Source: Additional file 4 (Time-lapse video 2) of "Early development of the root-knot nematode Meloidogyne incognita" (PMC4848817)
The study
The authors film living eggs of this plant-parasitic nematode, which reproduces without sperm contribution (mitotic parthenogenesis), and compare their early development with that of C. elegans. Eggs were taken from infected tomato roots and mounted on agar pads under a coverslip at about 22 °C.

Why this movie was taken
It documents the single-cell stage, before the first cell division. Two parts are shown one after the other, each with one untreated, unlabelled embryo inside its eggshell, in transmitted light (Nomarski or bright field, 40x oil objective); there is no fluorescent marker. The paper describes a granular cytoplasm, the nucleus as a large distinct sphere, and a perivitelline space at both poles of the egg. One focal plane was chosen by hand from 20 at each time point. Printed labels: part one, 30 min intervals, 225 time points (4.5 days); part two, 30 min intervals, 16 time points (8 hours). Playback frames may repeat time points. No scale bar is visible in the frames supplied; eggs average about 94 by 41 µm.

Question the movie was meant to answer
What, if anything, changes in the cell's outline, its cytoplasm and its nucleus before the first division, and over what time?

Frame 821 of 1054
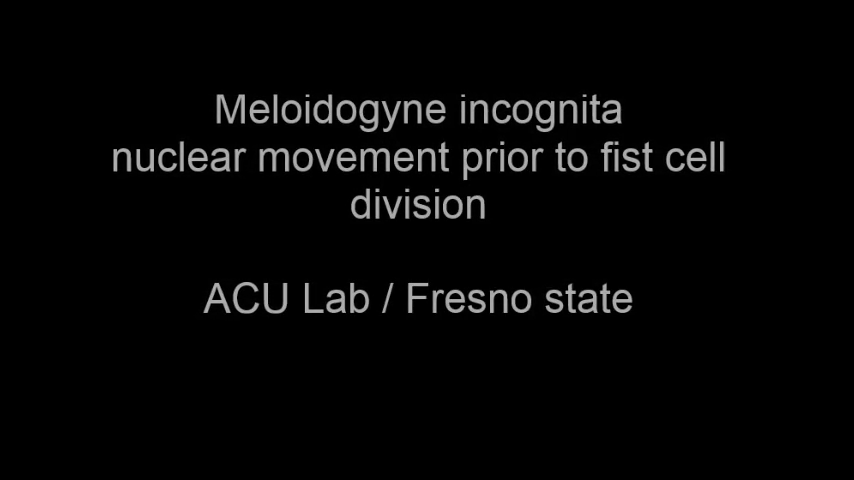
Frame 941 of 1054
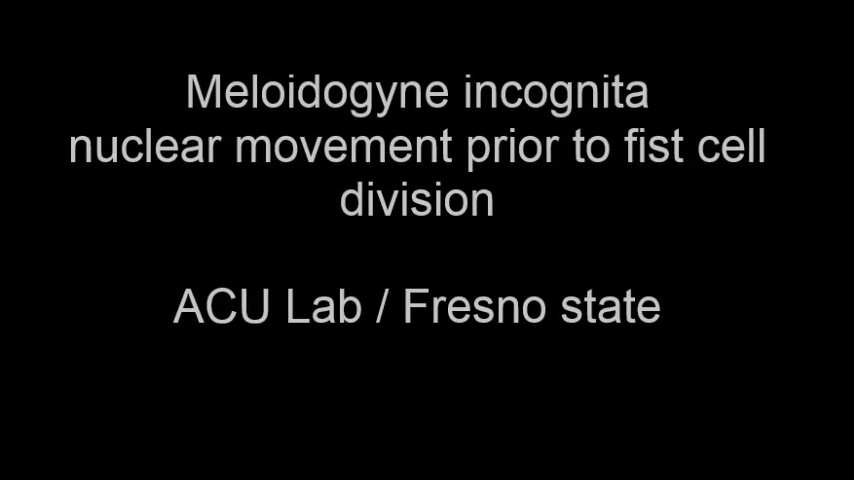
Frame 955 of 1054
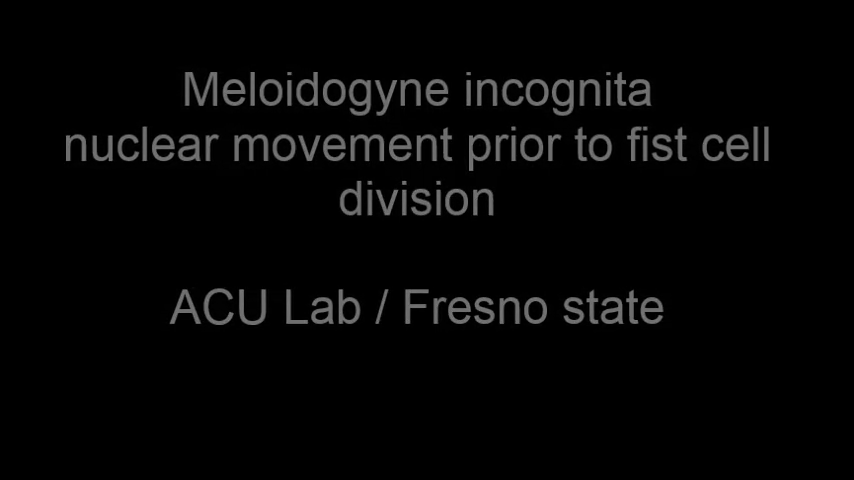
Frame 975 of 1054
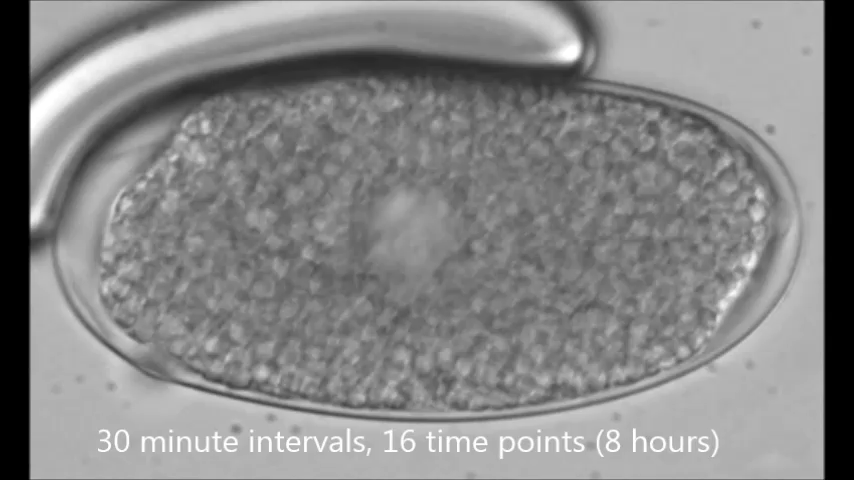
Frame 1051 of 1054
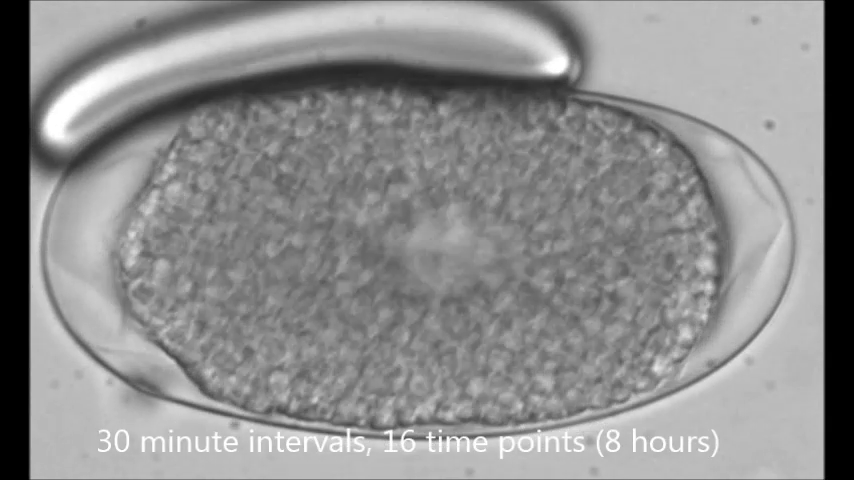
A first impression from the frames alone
After a pause, the nucleus or its remnant sweeps along the far cortex, leaving a pale wake. Seen, from my full-rate notes: the nucleus pauses for one half-hour step at the far upper cortex, then its pale zone shifts about 15 µm down that cortex in the next, with a rounded front and a trailing pale band, while granules in the meniscus half barely move. Inference: sideways gliding points to cortex-anchored motors or a local cortical flow, rather than simple centring or cell-wide streaming. The pale band may instead be nuclear sap released after envelope breakdown.

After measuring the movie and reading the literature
Egg nucleus pauses, then stretches and loses shape
In one egg of a root-knot nematode, filmed every half hour, the round nucleus moves off-centre, stops for one step near one end, next appears as a long pale band, and then as a ragged patch that drifts back to the middle, which looks more like a nucleus coming apart than an intact one gliding along the cell edge.

What can be said rests on one embryo, and the key picture is one of 16 time points. No envelope or DNA marker, second focal plane or faster series exists to test the cause.

This egg develops without a sperm contribution, so what moves its nucleus before first division is of interest. The first reader saw it pause at the far upper end, then sweep along the cortex leaving a pale wake, and inferred cortical motors or local flow.

The pause is real: the nuclear centre moves 91 and 52 px in two half-hour steps, then about 4 px. The next picture also changes as reported: the leading edge lies 114 px further on, about 11-14 µm depending on scale. It is not a blend of its neighbours.

The description needs changing. At 2.5 h there is no round nucleus with a fading trail but a bent band about 195 by 71 px, narrower than the earlier disc at all four thresholds tried, its upper end still where the nucleus was. Half an hour later it is a ragged patch containing granules, which drifts to the centre and lengthens along the egg. Granules 3-5 µm deep separate it from the cell edge. I infer stretching and breakdown of the nucleus, the reader's own alternative. Against this, the patch is rounder again at 7.0-7.5 h, and its volume seems too large for nuclear content alone. A wake or a granule-free aster remains possible: a tail is visible at 1.5 h, and fixed eggs in the paper have tubulin gathered on one side of the nucleus.

That granules elsewhere barely move was not upheld; too few matched in this step. Instead, three cytoplasmic regions keep their pattern poorly before 2.5 h (mean correlation 0.15-0.22), better from 2.5 to 6.5 h (0.32-0.49), and poorly again at the end. Eggshell correlation does not follow this, so changing focus is not the obvious cause, though the split was chosen afterwards and two early steps may differ in plane. A fall in stirring near nuclear breakdown is therefore suggestive only. Flow at the cortex is untested.

No repeat is possible: the other movie starts later, and the part-one nucleus stays central in the frames viewed.

The paper prints every one of these pictures in Fig. 4b as nuclear migration but, in the passages read, does not describe the pause, stretch or outline loss. Nuclear or spindle relocation is known in other nematode eggs. This is a small addition. The authors' own 20-plane stack at 2.0-3.0 h could exclude a focal effect; labelled envelope, DNA and tubulin imaged every 30 s would decide the cause.

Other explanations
(1) Intact nucleus glides along the cortex on anchored motors and leaves a granule-free wake: 0.15. FOR: rounded dark-edged front, path roughly parallel to the edge, tail at 1.5 h, pale area larger than the nucleus. AGAINST: no body of the former width; 3-5 µm of granules between zone and edge; ragged outline at 3.0 h. Mechanism untested: only 3% of right-rim patches matched, so cortical flow is neither shown nor excluded.
(2) One-sided aster or spindle region that excludes granules, with the nucleus partly out of plane: 0.17. FOR: tail before the pause; tubulin gathered on one side of the nucleus in the paper's fixed eggs (Fig. 7; Fig. 8a). AGAINST: no live marker.
(3) Focal-plane choice alone: 0.08. FOR: planes hand-picked from 20. AGAINST: a section through a sphere is round; shell region correlation across 2.0 to 2.5 h is 0.80 (0.68 lower right), similar to steps without such a change.
(4) Cell-wide streaming carries the nucleus: 0.05. FOR: granules decorrelate everywhere before 2.5 h. AGAINST: no coherent displacement field recovered, weak at 30 min sampling.

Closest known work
Nearest: PMC4848817 (opened), same embryo and pictures, called nuclear migration. Left as new: only the measured pause, stretch and loss of outline in one embryo, and the drop in granule stirring. PMC11258339 (opened at passages): in parthenogenetic Rhabditophanes diutinus, prometaphase I spindles lie away from the cortex and anaphase I next to the membrane, suggesting relocation; sperm-free like this egg, but fixed, another species, and a spindle rather than a nucleus. PMC5648466 (opened at passages): Diploscapter coronatus, one polar body, single slightly eccentric pronucleus. PMC12475937 (opened at passages): C. elegans kinesin-1 moves yolk granules inward and indirectly the meiotic spindle outward; cites McNally 2009 on polarised oocyte nuclear migration (title only seen). PMC5794175 (opened at passages): first-division spindle movements in 42 nematode species, imaged from meeting of the pronuclei. PMC3464786 (opened at passages): Plectus, single pronucleus, nothing comparable seen. Lahl 2006 was not available to me.

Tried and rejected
Phase-correlation registration of the near-empty corner failed (shifts up to 57 px); speck positions used instead. Cross-fade tested and rejected at the old nuclear rim. Granule tracking near the nucleus and right rim with two patch sizes matched too few patches to test cortical flow. Shell-edge sharpness was uninformative as a focus index (14.5-29.5); shell correlation used instead as a rough plane proxy. The cell-edge trace has stray points, so the 129 px gap at 0.5 h is not used and the 22 px gap at 1.0 h may be too small. Pale areas depend on mask settings: 6,533 or 7,292 px at 2.0 h; 9,083 or 10,369 px at 2.5 h. Nine literature searches; the two on Meloidogyne cytology returned no live description apart from the source paper.

